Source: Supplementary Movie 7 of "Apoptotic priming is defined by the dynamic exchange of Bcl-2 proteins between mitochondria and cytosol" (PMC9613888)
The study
The authors use photobleaching and photoactivation in live cells to measure how anti-apoptotic Bcl-2 proteins move between mitochondria and cytosol, and how this relates to BH3-only proteins, which regulate the other family members, and to a cell's readiness for apoptosis.

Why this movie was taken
It belongs to a set in which Bcl-XL is filmed with different BH3-only proteins; here the partner is Bad. The cells are mouse embryonic fibroblasts lacking Bax and Bak, transiently expressing photoactivatable GFP-Bcl-XL (green once activated by a 405 nm laser pulse in a chosen region), mCherry-Bad (red; its mitochondrial signal was used to pick expressing cells) and H2B-mRFP (also red, a nuclear marker of transfected cells). Single panel, spinning-disc confocal, 63× objective. The figure legend gives one image every 5 s; no clock or scale bar is visible in the frames supplied.

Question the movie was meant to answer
When Bad is co-expressed, what happens over time to the Bcl-XL signal in the photoactivated region?

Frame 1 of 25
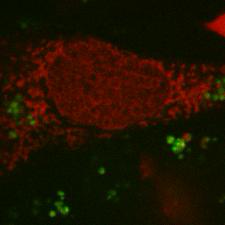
This fibroblast has mCherry-Bad docked on its mitochondria, which crowd both ends of the H2B-mRFP-marked nucleus as short rods, dots and a denser tangle. Bcl-XL is a tail-anchored guardian of the outer mitochondrial membrane. Other work shows that it also moves back into the cytosol, so its mitochondrial pool reflects a balance between insertion and release. Bad's BH3 helix binds the Bcl-XL groove, normally displacing the pro-death partners held there. With Bax and Bak missing, the cell lacks the main effectors that permeabilize this membrane, so Bcl-XL traffic can be followed without Bad triggering the usual mitochondrial death.

The 405 nm pulse will mark the Bcl-XL in one region. If it exchanges freely, the marked protein should drain into the cytosol and reach other mitochondria; if Bad holds it in the membrane, it should stay put.

For now Bcl-XL appears dark: no GFP signal traces the Bad-positive mitochondria, which suggests the pulse has not yet come. The round GFP-channel granules do not follow the mitochondria, and similar clusters lie outside this cell's Bad-labelled area, so they are probably autofluorescent lysosomes or debris. The intact, evenly filled nucleus shows no apoptotic condensation.

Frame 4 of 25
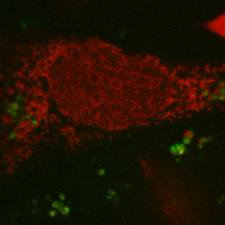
Bcl-XL is still unmarked: no GFP signal has appeared along the Bad-positive mitochondria, so these frames serve as a baseline, and its retention or release cannot yet be judged. Bad itself stays concentrated on the mitochondria rather than spreading through the cytosol, which suggests a stable bound population, although a steady signal could also hide continuous exchange.

The mitochondria keep moving. At the narrower end of the nucleus, the crossed tangle rearranges from image to image into a compact cluster, with strands running back along the nuclear edge. Motor transport along microtubules probably drives this, though a slight focus change could add to it. Mitochondrial motion will therefore carry marked Bcl-XL short distances even if the protein never leaves its membrane.

The granules outside this cell regroup too: one now appears between the bright cluster and its Bad-channel neighbour. That favours vesicles, probably lysosomes in an adjacent unlabelled cell, over inert debris.

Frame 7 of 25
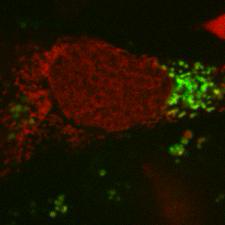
Bcl-XL has now been marked: between the fifth and sixth images the 405 nm pulse switched on GFP-Bcl-XL at the narrower end of the nucleus. It outlines the short rods and dots that carried Bad just before, so in this region Bcl-XL and Bad share the same mitochondria. The sudden brightening reports activation of protein already there, not recruitment.

One image later, nominally 5 s, the marked Bcl-XL still sits on these rods with little obvious loss. The cytosol between them stays dark, and mitochondria beyond the opposite end of the nucleus gain no signal. A large soluble pool would probably have spread through the cell within seconds, so most of the marked protein seems membrane-bound, though a small, diluted fraction could go unseen. Whether Bad slows its release needs more time.

Bad's signal is weak on the brightest rods but persists elsewhere, which probably reflects mCherry bleaching by the pulse rather than Bad leaving.

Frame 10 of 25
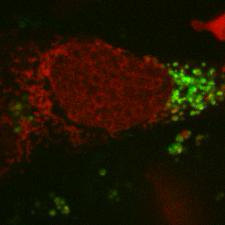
Marked Bcl-XL stays on its mitochondria: roughly 20 s after the pulse the organelles beside the nucleus are still bright, the cytosol between them is dark, and mitochondria beyond the opposite end of the nucleus have gained no clear GFP signal. Freely exchanging protein should have begun draining, so this fits slow release, as expected if Bad holds Bcl-XL in the membrane. A small loss would be hard to see, and without a Bad-free cell here, the retention cannot be credited to Bad.

What changes is the mitochondria themselves. The marked cluster loosens and reshuffles, with more separate dots at its edge, and a Bad-rich, weakly marked organelle now lies among marked ones on the side away from the nucleus. Transport probably carries the protein along with its organelle; shorter profiles could reflect fission or rods tilting out of focus.

The bright neighbouring cell pushes out a narrow, round-tipped process, either a bleb or an ordinary protrusion.

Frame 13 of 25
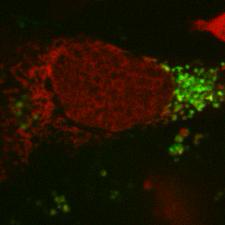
Marked Bcl-XL remains membrane-bound about 35 s after the pulse. The mitochondria beside the nucleus are still bright, the cytosol around them is dark, and Bad-positive mitochondria beyond the other end show no clear gain. The few GFP-channel granules there shift position without tracing mitochondria, so they are probably the same autofluorescent vesicles rather than arriving Bcl-XL. Longer retention strengthens the case for slow release, though slow leakage would still be hard to judge by eye.

The marked mitochondria repack: gaps in the cluster's middle fill in while dots at its edge move independently. Signals for both proteins coincide on a short organelle at the nuclear corner and on another at the outer side, as expected if they share one outer membrane. Overlapping organelles, or fusion of marked with unmarked ones, could also produce this.

A round Bad-channel body appears beside the dim, out-of-focus neighbour, perhaps a bleb or protrusion entering focus. The bright neighbour's process has lost its rounded tip and tapers, showing its edge is dynamic.

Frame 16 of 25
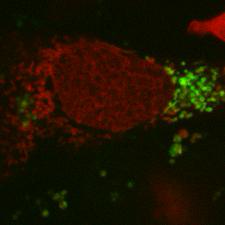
Bcl-XL is still held on the mitochondria about 50 s after marking, even as those mitochondria are rapidly rearranged. A chain of marked organelles forms at one nuclear corner and then contracts into a bright knot, while thin strands line up along the nuclear edge at the other corner and a gap opens behind them. Microtubule transport, perhaps with some fission and fusion, could do this. Several marked profiles look hollow, as expected for a protein in the outer membrane around an unlabelled matrix.

The strands carry both Bad and moderate Bcl-XL signal. Release through the cytosol should also label distant mitochondria, yet those show no clear gain, so partly marked organelles moving in, or fusion, is likelier. The cluster is slightly sparser, but spreading, focus or bleaching could explain that as well as slow leakage.

The bright neighbour's process lengthens and regains a rounded tip. The round body beside the dim neighbour vanishes, by retraction or leaving focus.

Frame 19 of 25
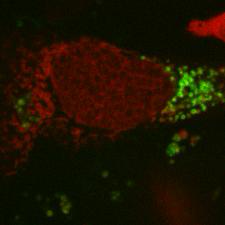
Bcl-XL is still retained about 65 s after marking, although the mitochondria carrying it now look rounder. Separate dots and small rings become more common among them, and a thin marked strand that briefly stretched along the nuclear edge gives way within one image to a short row of dots. Fission or beading could do this, but so could the strand tilting or moving away. Mitochondria beyond the other end of the nucleus keep more threads and loops, so local stress from the 405 nm pulse is a possible contributor; the marked organelles were already short at the start, however.

The knot at the nuclear corner opens into an arch around a dark gap while another clump gathers farther from the nucleus. Transport is therefore redistributing Bcl-XL with its organelles. The cytosol stays dark and the distant Bad-positive mitochondria gain no clear signal, which still favours slow release over free exchange. A small dot brightens on the nuclear edge, apart from the cluster, and then stays in place; it is perhaps a marked mitochondrion that moved there or came into focus, or an autofluorescent vesicle.

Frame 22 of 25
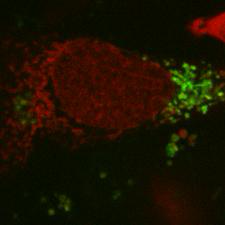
Bcl-XL is still on its mitochondria about 80 s after marking, and those mitochondria are becoming elongated again. The dots and rings give way to short rods, several radiating from a knot beside the nucleus. A thin marked bridge joins this knot to the outer clump and persists for two images, which could be fusion, a stretched tubule or simple overlap. At the nuclear corner, a row of dots is replaced within one image by rods pointing into the knot. This quick return of rods weakens my earlier suggestion of laser stress: the rounding was more likely reversible remodelling, tilt or focus.

The cytosol stays dark and the Bad-positive mitochondria beyond the nucleus gain no clear signal, so slow release remains the best reading, with Bad's contribution untested here. The small dot on the nuclear edge still stays in place and fades slightly.

In the bright neighbour's process, a Bad-free hole widens near the tip, probably a vacuole or a folded edge.

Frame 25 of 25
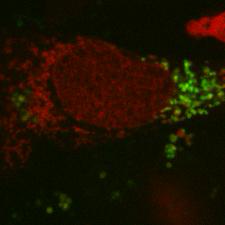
Bcl-XL ends the movie still on its mitochondria. About 95 s after the pulse the marked region keeps roughly 70–85% of its first GFP signal, the cytosol between organelles stays dark, and the Bad-positive mitochondria beyond the opposite end show no clear gain. The marked pool is therefore largely retained with Bad present, and bleaching probably explains part of the modest fade. In the paper's film of Bcl-XL without a BH3-only partner, the marked region loses more than half its signal by this time while distant mitochondria light up. That contrast supports Bad slowing release, though each condition is one cell and slow leakage is not excluded.

The thin marked bridge outlasts the two images I noted, spanning knot and outer clump for two more before disappearing in the last. Its persistence makes chance overlap less likely; fission, retraction or movement out of focus could end it. The cluster then opens into separate rods and dots, and short profiles carrying both Bad and Bcl-XL lie at both nuclear corners, consistent with transport or mixing of mitochondria rather than cytosolic exchange.

The neighbour's process broadens as its Bad-free hole shrinks, favouring a closing fold or a shrinking or defocusing vacuole.

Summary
Bcl-XL guards the outer mitochondrial membrane, and its level there reflects insertion balanced against release. Without a BH3-only partner, about half of mitochondrial Bcl-XL exchanges with the cytosol, with a half-time near 20 s (PMC3594749). Bad's BH3 helix occupies the groove that Bcl-XL uses to restrain pro-death partners. Because these fibroblasts lack Bax and Bak, Bcl-XL traffic can be followed without the usual membrane permeabilization.

For the first 20 s (frames 1–5) Bad labelled mitochondria at both ends of the nucleus while GFP-Bcl-XL stayed dark. Between about 20 and 25 s (frames 5–6) the pulse marked Bcl-XL on mitochondria beside the narrower end. It remained on them until the movie ended at about 120 s, fading only modestly, with the cytosol dark and no clear gain on distant mitochondria. Meanwhile the organelles kept remodelling: clustering at 65–75 s, dots and rings near 90 s, rods returning from about 105 s, and separate rods and dots at the end. The marked protein therefore travelled mainly with its organelles. The nucleus showed no apoptotic condensation.

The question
With Bad co-expressed, the marked Bcl-XL is largely retained in the activated region for about 95 s. Its signal shows no net loss for the first 20 s (frame 10), then declines slowly to roughly 70–85% of its first value by frame 25, depending on how tightly the region is drawn. Mitochondria beyond the opposite end of the nucleus stay Bad-positive without clear Bcl-XL gain.

The paper's other movies give the contrast. With Bcl-XL alone, or with Noxa, the marked region falls to roughly 40–60% by the same time and distant mitochondria become labelled. With tBid, Bim or Puma, the mark is retained much as it is here. Bad therefore behaves like the retaining partners, which supports it slowing Bcl-XL release. Granules unrelated to the mark also dim, so bleaching probably accounts for part of the loss; slow leakage remains possible. Each condition is one cell, so replicates and bleaching-corrected rates are needed before the difference is credited firmly to Bad.

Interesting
First, Bad's signal in the marked region drops by about half when the pulse comes, with no matching gain elsewhere, and the raw signal then stays nearly flat while the rest of the cell slowly bleaches. Compared with distant mitochondria, Bad on the marked ones thus recovers only a minor part of its loss by frame 25, and incoming unbleached organelles could supply that. If the pulse bleached mCherry, Bad itself may exchange slowly, as expected for a stable complex with Bcl-XL. My confidence is low to moderate: the Puma movie shows little such loss, so pulse strength or channel merging may matter. Deliberate mCherry bleaching, with channels measured separately and a BH3-mutant Bad, would test it.

Second, organelles at the nuclear corners carry both Bad and weaker Bcl-XL signal (frames 13–25). Fusion may share membrane protein between marked and unmarked mitochondria, though overlap or partial activation is possible. My confidence is low to moderate. A photoactivatable matrix marker, with and without mitofusins, would distinguish these.

Third, the bright neighbour extends a process and its Bad-channel signal fills it fairly evenly, without reaching the display ceiling. Excess Bad may spill into the cytosol once mitochondrial sites fill, but only the process is in view, and camera saturation, blur or a lack of mitochondria there could give the same look. My confidence is low. Imaging whole cells at lower exposure, across expression levels, would test it.

